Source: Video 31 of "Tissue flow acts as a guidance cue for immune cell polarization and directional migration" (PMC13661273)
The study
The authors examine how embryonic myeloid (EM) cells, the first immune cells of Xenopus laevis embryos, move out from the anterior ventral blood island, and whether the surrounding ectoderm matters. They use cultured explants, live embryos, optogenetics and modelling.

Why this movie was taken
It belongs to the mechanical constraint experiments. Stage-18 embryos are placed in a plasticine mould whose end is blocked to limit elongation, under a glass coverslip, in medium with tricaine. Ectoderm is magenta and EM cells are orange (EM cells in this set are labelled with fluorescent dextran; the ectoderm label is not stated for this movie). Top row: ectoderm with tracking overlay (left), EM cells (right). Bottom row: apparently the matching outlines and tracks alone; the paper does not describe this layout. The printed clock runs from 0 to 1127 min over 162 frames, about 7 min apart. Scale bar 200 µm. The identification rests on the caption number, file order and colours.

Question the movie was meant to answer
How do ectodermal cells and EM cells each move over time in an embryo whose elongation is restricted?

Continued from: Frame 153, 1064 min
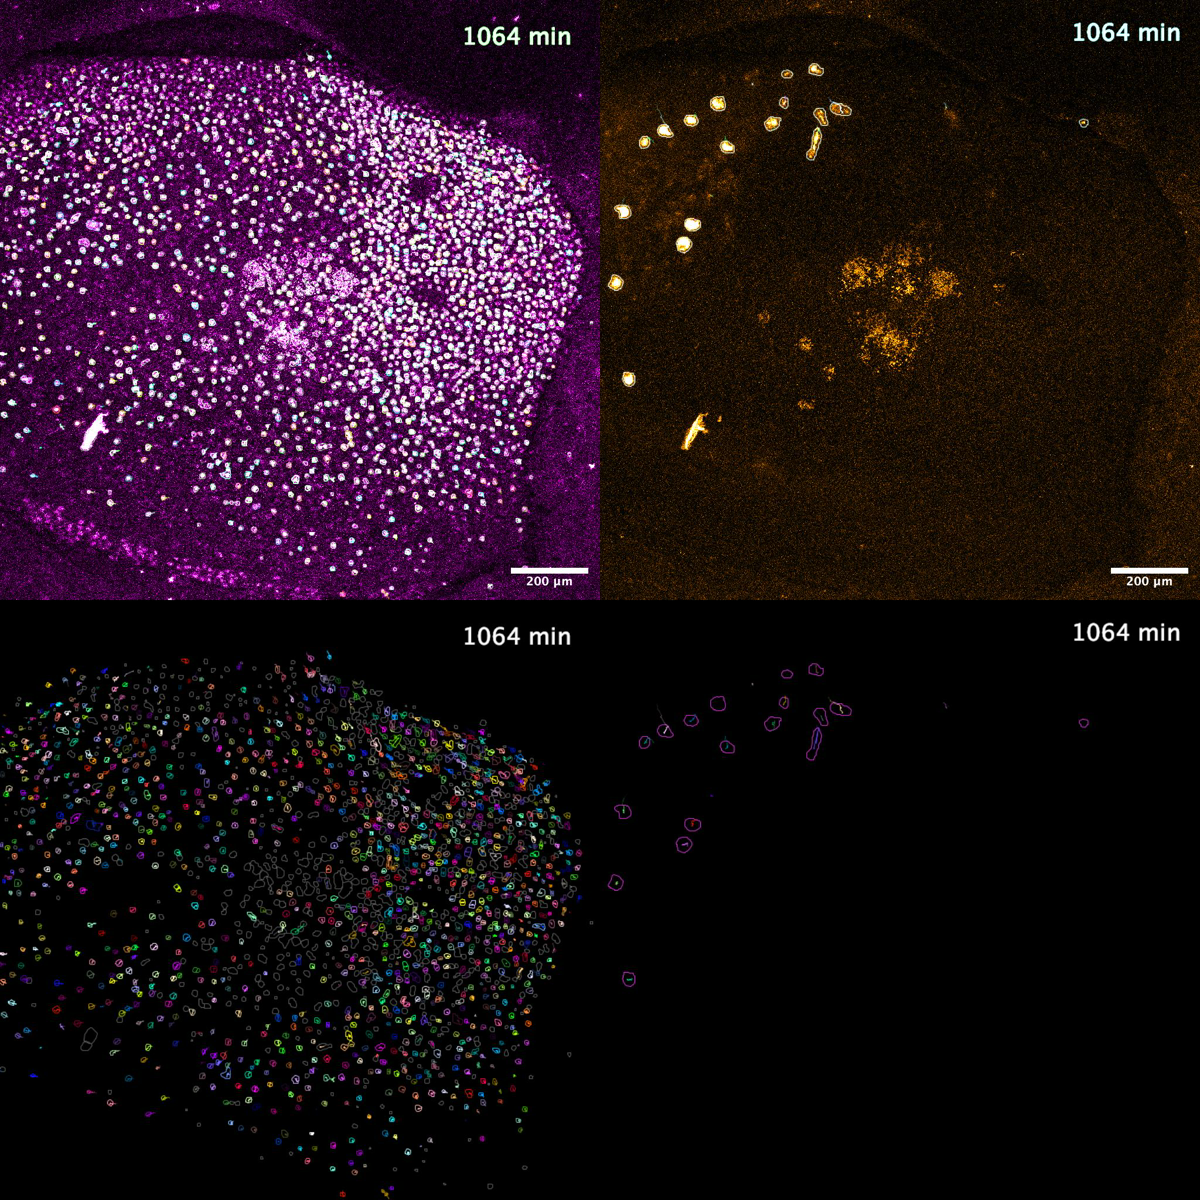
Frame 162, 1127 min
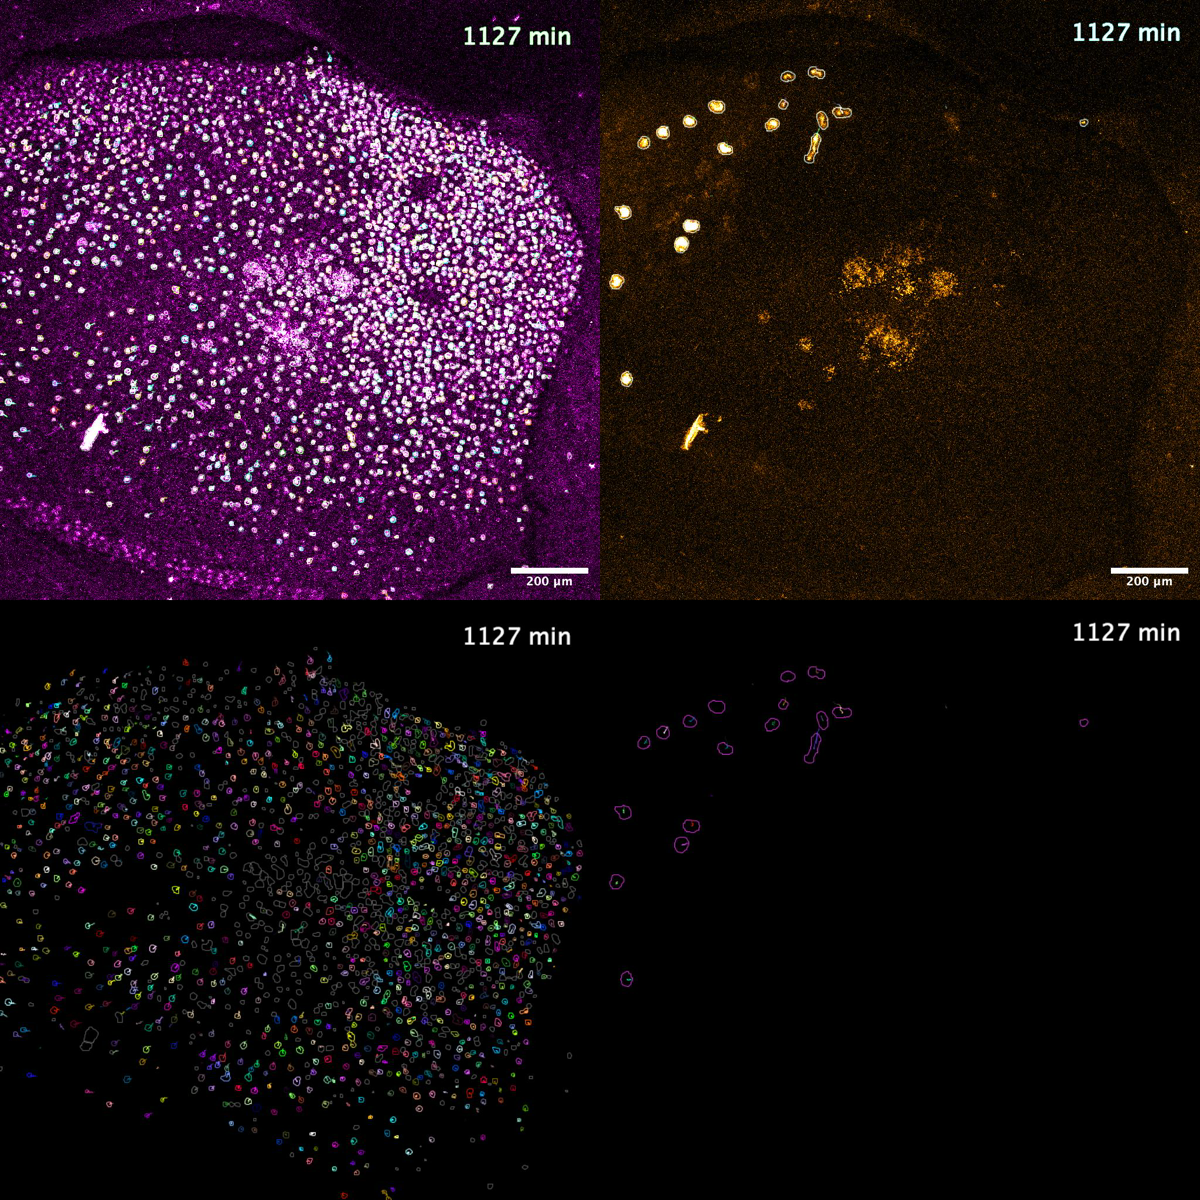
Both populations end the movie essentially arrested. The labelled EM-like cells shift by only about 10 µm or less over 63 min, with no restart of migration and no new arrivals. Ectodermal cells keep their neighbours and their uneven density, so the sheet neither recoils nor evens out at this stage. The elongated body is still about 85-90 µm long, so rounding is not universal; it may be a cell caught between neighbours or a short chain. Paths may also shorten because no future positions remain to draw, but the nearly fixed cells confirm the stop independently.

Overall, the ectoderm flowed from the start, slowed, slipped back once and stopped, while EM-like cells migrated later and then stalled, still grouped near one edge of the embryo. Blocked elongation therefore did not prevent EM migration from starting. Tissue jamming could have limited it, as could declining health or normal completion. In the study's side-by-side movie an unconstrained embryo elongates and its labelled cells disperse as mostly round bodies, while its constrained partner keeps more of them elongated. That comparison suggests restraint alters EM behaviour, but one pair of embryos does not explain the arrest here.

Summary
In the embryo, an ectodermal sheet covers individually migrating myeloid cells; here the ectoderm moves first and the EM-like cells later. From the first frames the ectoderm flows as a connected sheet at about 0.5-0.6 µm/min, its streams parting towards a crowded flank and the opposite way. Flow weakens on one side by 210-336 min and on the crowded flank by 483 min, leaving a sheet of uneven density. At about 532-553 min much of it slips back by 10-20 µm, then moves only weakly. The fixed central clusters are as still as an inert rod and are probably debris or stray label, not the blood island.

Compact labelled cells, probably EM cells, emerge from a hazy labelled zone near the embryo's edge from about 280-300 min. More come into view and move inward through 770 min, at 1-3 µm/min when moving, with pauses, turns and elongation, while the ectoderm falls to about 0.1 µm/min. From about 850-900 min the front cells stop and most round up. By 1127 min both populations are almost still. Restraint, declining health or normal completion could explain the arrest.

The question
The movie partly answers it. Despite the blocked end, the ectoderm moves early as a coordinated, diverging sheet (0-210 min), slows unevenly (210-483 min), slips back once (532-553 min) and nearly stops (917-1127 min). EM-like cells move later and individually, each with its own timing and turns (about 300-900 min), then stall and mostly round up while still grouped near one edge of the embryo (1064-1127 min). Blocking elongation therefore did not abolish either movement. This movie has no unconstrained embryo and never shows departure from the blood island, so it cannot show how much the block reduced either movement, or whether ectodermal flow guides EM cells. The study's side-by-side movie helps a little: labelled cells spread as mostly round bodies in an elongating unconstrained embryo, but are more often elongated in a constrained one. EM identity here also rests on label and behaviour.

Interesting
1. EM-like cells migrate most clearly after nearby ectodermal flow has weakened, in a region where streams had earlier diverged. Earlier stretching could have opened space or changed the substrate. The timing is fairly sure, the link speculative. Halting the ectoderm optogenetically before or after the stretch, then tracking EM cells, would test it.

2. The ectoderm abruptly slips back at about 532-553 min, while EM-like cells show no common jump. The two layers are therefore not rigidly coupled. The slip is clear, since debris, rod and outline stay fixed; its cause is unknown. It could be released tension, a muscle contraction or the embryo settling. Membrane labelling plus laser ablation at intervals would show whether tension builds up against the block.

3. Most EM-like cells round up after stopping, although one elongated body, or short chain, persists. Compact shape is common in the unconstrained embryo too, so rounding need not mean ill health. The rounding is clear, the cause unknown. Releasing the mould late while imaging F-actin and a death marker would separate reversible arrest from decline.

